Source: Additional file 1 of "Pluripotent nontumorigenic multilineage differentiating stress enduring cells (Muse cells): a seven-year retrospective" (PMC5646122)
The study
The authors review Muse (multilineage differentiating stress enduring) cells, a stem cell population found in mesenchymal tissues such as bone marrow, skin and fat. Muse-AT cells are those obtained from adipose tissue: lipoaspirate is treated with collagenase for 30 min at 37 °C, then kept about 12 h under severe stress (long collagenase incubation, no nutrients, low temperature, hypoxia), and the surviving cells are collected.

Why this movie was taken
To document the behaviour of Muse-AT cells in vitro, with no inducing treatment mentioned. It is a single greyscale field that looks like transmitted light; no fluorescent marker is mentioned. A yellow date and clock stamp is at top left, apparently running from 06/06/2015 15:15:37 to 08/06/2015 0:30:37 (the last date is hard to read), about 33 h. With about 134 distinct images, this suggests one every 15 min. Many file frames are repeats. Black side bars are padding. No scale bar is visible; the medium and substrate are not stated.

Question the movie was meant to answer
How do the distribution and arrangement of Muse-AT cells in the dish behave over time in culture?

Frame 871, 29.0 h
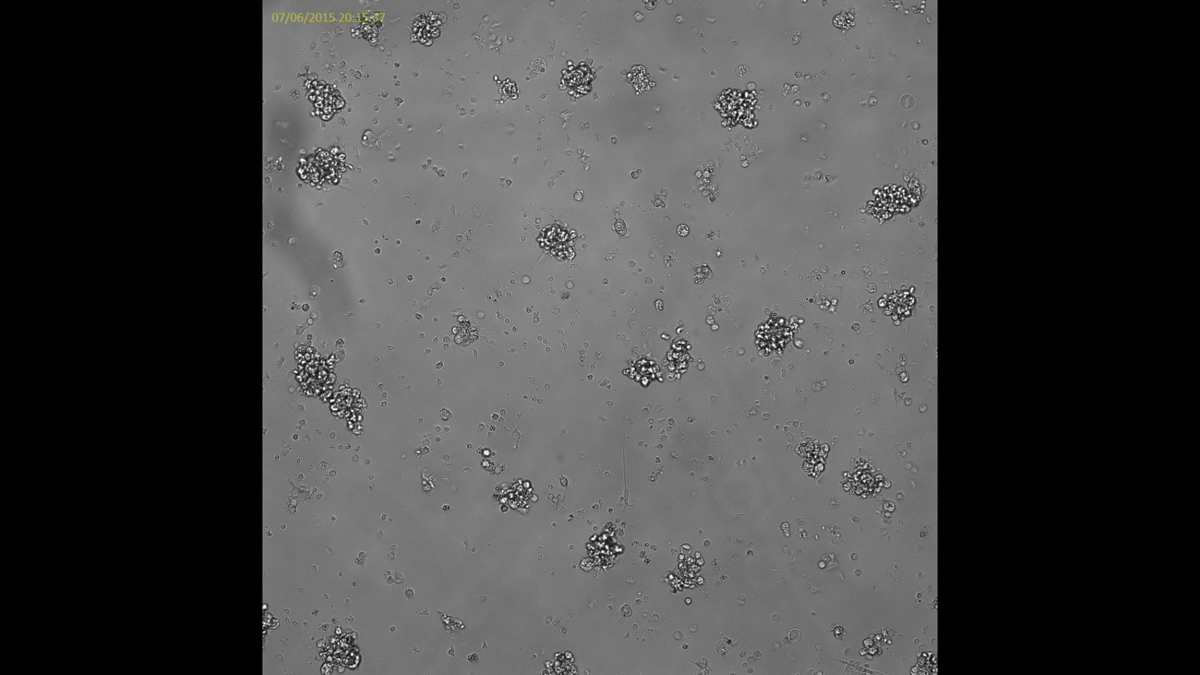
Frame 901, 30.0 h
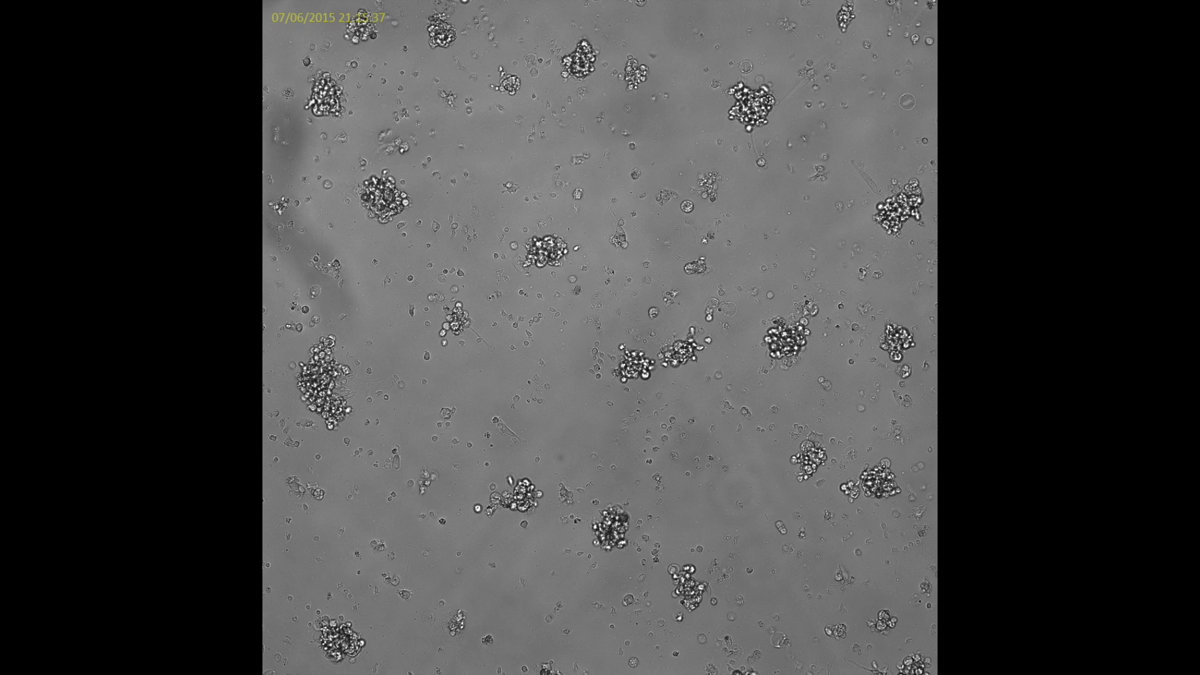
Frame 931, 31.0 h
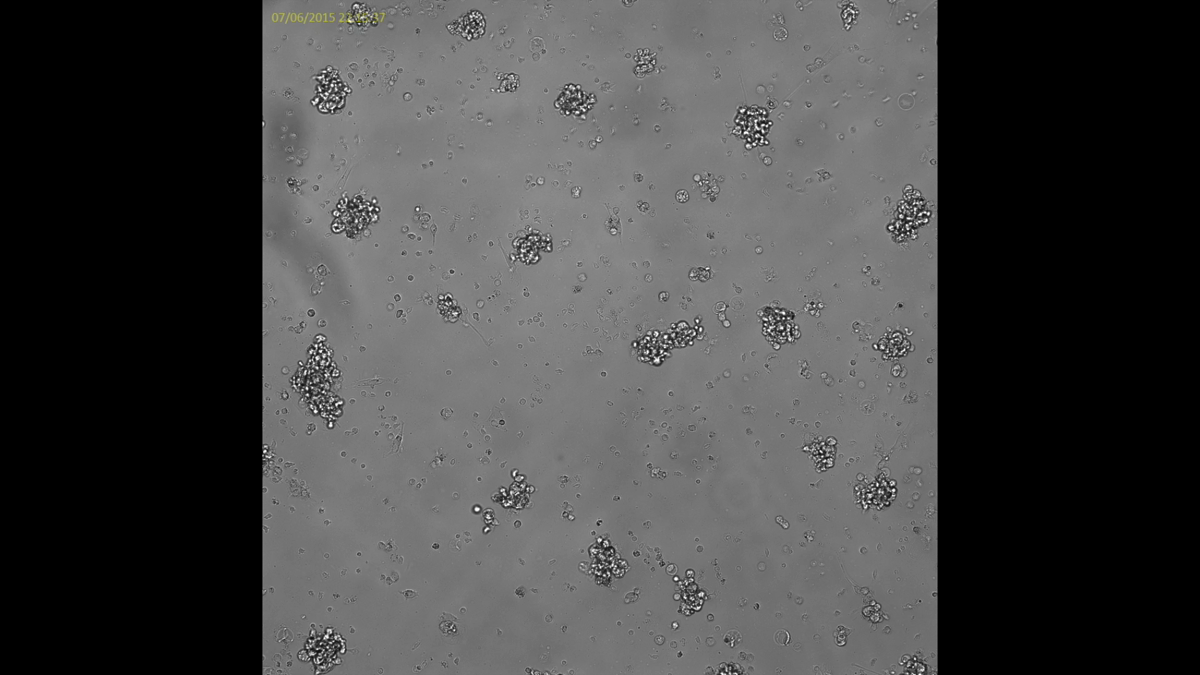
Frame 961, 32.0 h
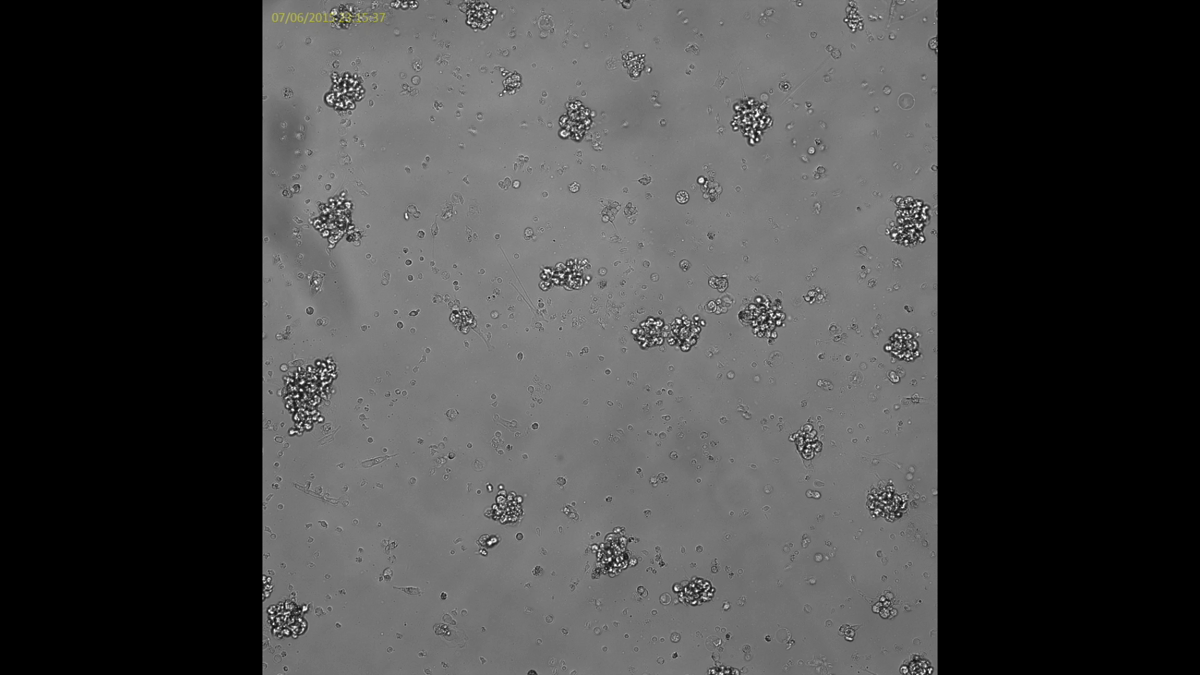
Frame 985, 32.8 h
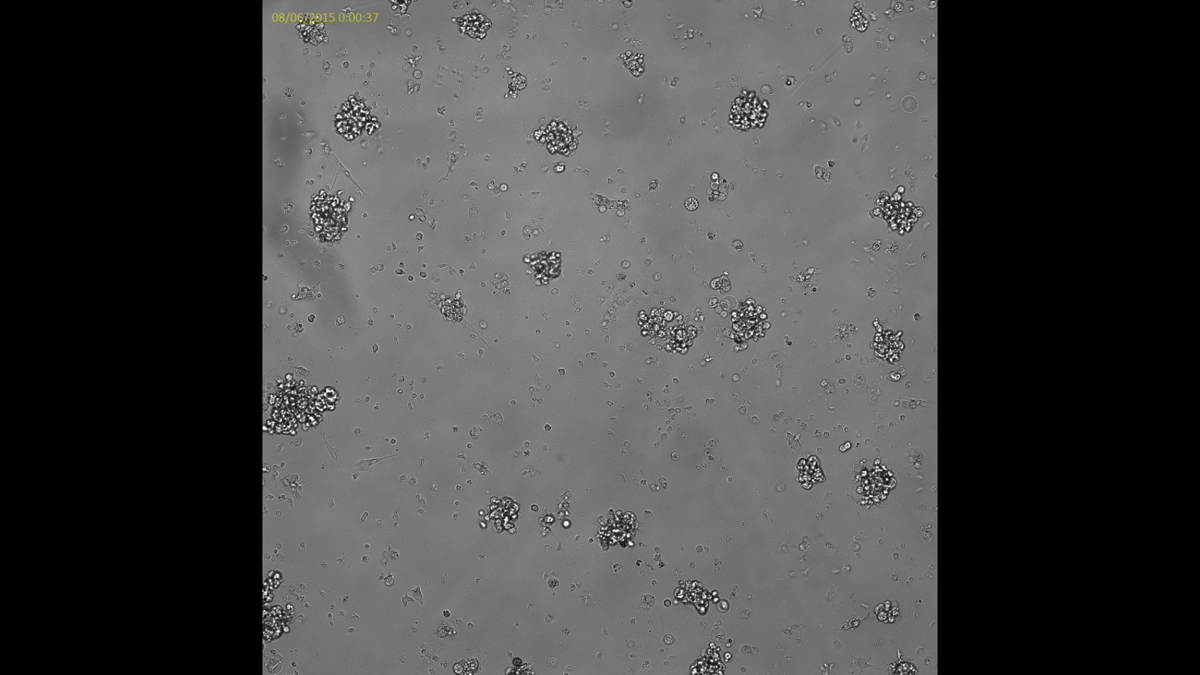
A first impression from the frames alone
Sawtooth movement: a fast jump inward, then a slow return over 2-3 h. Seen: the cluster changes place modestly at 29.0-29.4 h, jumps well inward by 30.0 h, then drifts back outward through 30.4, 31.0, 31.3 and 32.0 h to about its earlier sideways position. It keeps a net shift down the field. A thin strand lies at its upper edge around 31.0-31.3 h. Note 17 describes only a reversal; the contact sheets show that the two legs differ strongly in speed. Inference: elastic tension may be stored in stretched attached cells and released when an adhesion fails, then rebuilt by slow crawling. Ordinary back-and-forth crawling should give legs of similar speed.

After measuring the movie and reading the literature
One cell clump jumped, then drifted back
One clump of fat-derived cells moved nearly its own width within 15 minutes and came back unevenly over two hours; other very large jumps in this dish also tended to be partly undone, but the fast-out, slow-back shape was seen in only this one case and nothing shows that stored tension caused it.

The cause of this jump was not tested and cannot be tested at 15 min sampling. The jump itself is real. In one cluster at upper left, 55-60 px across, the centre moved 48 px between consecutive images (29.75 to 30.0 h), while the background stayed put and other clusters moved little or in mixed directions. It then came back 88% along the jump axis in 2 h and kept about 30 px of downward shift. The return was uneven: a 20 px first step, then an 18 px inward step against the trend.

Does this happen to other clusters? In the strict form, no: of 71 steps above 18 px, only 1 was followed by a near-complete return without another big step, and that one is this event. Averaged over those 71 steps the net return was 5%, where an injected sawtooth gave 67%.

Three measurements go against a plain random walk, and I had understated them. Steps above 25 px with steady cluster area were partly undone in 15 of 18 cases, by 58% on average, outside the shuffled range and more than before the step (25%). In large clusters the lag-4 correlation is negative and displacement over 4 h is smaller than in shuffled tracks. So some weak pull back toward a place may exist. The 25 px result came from scanning 24 threshold and filter choices, fades below 20 px and includes at least one segmentation error, so it is a lead and not a finding.

The first reader's mechanism, stored elastic tension released by a failing adhesion, is not supported. The cluster lay nearly across its direction of jump (84 degrees), and in large clusters step size falls slightly with elongation. It was, however, somewhat more elongated than usual, and stretch in individual attached cells could not be measured. Pulling by attached cells is a fair rival: a process is visible on one side before and a spindle cell on another after, with no link resolved during the jump.

How rare is this one event? Against its own steps, a return this large has a chance of 0.7%; against its own late steps, 19%; and in 87% of shuffled data sets one of the ten largest steps returns as far. It was chosen by eye.

The review and all three of its figures say nothing of cluster movement. The nearest opened paper reports heavy-tailed cluster motion in cancer-cell gels. What remains new is a description from one movie.

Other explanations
(1) Tug by attached cells on either side, about 28%. For: a process on the lower-right side before the jump and a spindle cell at the upper edge after; the partial undoing of the largest jumps. Against: the jump was mainly rightward, no connection is resolved during it and no shortening was measured. (2) Elastic tension stored in a stretched cluster, released by adhesion failure and rebuilt slowly (first reader), about 10%. Against: the cluster lay at 84 degrees to its jump, and step size falls slightly with elongation in large clusters (Spearman -0.11, p=0.004); no rear tether or recoil seen; the slow-return form was 1 of 71. For: largest jumps are partly undone, more after than before them; the target was somewhat more elongated than usual (71st percentile of its track). Large steps lie no nearer the long axis than small ones (median 36 vs 43 degrees, p=0.28). Stretch of single attached cells, rather than the cluster, was not testable. (3) Bulk flow or a knock, about 4%. Against: of 17 other tracked clusters, 12 moved <10 px in that interval and the largest 23 px leftward. A local flow is not excluded. (4) Stage jump, splice or identity swap, about 3%. Against; area 2267 to 2224 px².

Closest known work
Nearest opened: PMC4607978 (passages): prostate cancer-cell clusters in 3D gel, some moving apparently at random or toward each other, protrusions between clusters, heavy-tailed velocities. Same: bursty cluster motion. Different: cells, gel, a chemotaxis model; no jump-and-return in the passages read. PMC5442729 (passages): same video and cells, no movement analysis. PMC3673968 (passages): Muse-AT cells cluster in suspension or adherent, no tracking found. PMC13248798 (passages): snowballing assembly of cells and microgels by migration and adhesion; no sawtooth found. PMC10881163 (passages): says fibroblast tails retract abruptly, often apparently passively by release of adhesions; the single-cell form of the proposed mechanism, not clusters. PMC6863396 (not opened; abstract): membrane tension in rear retraction. Left as new: only the description of large, partly reversed jumps of Muse-AT clusters, in one movie; the search covered ten queries of open-access papers.

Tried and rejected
Stage drift and splice: not found. Whole-frame phase correlation gave up to 3 px, not matched by the dark band or patches; I take it as cluster motion. Common flow: not found. Elongation before large steps: weak opposite trend. Alignment with the long axis: no difference. My own first claim of no memory at any lag: withdrawn, because lag 4 and the 4 h MSD depart from shuffled tracks. My first claim of no return after large steps: narrowed, because it fails for area-filtered steps >25 px. Tracks are fragments, not independent clusters: 44 tracks are fewer clusters. Heavy tail survives the area filter (99th percentile 30.5 px vs 15.2 for a Gaussian walk, 618 steps), though some large steps are merges or segmentation errors by eye.

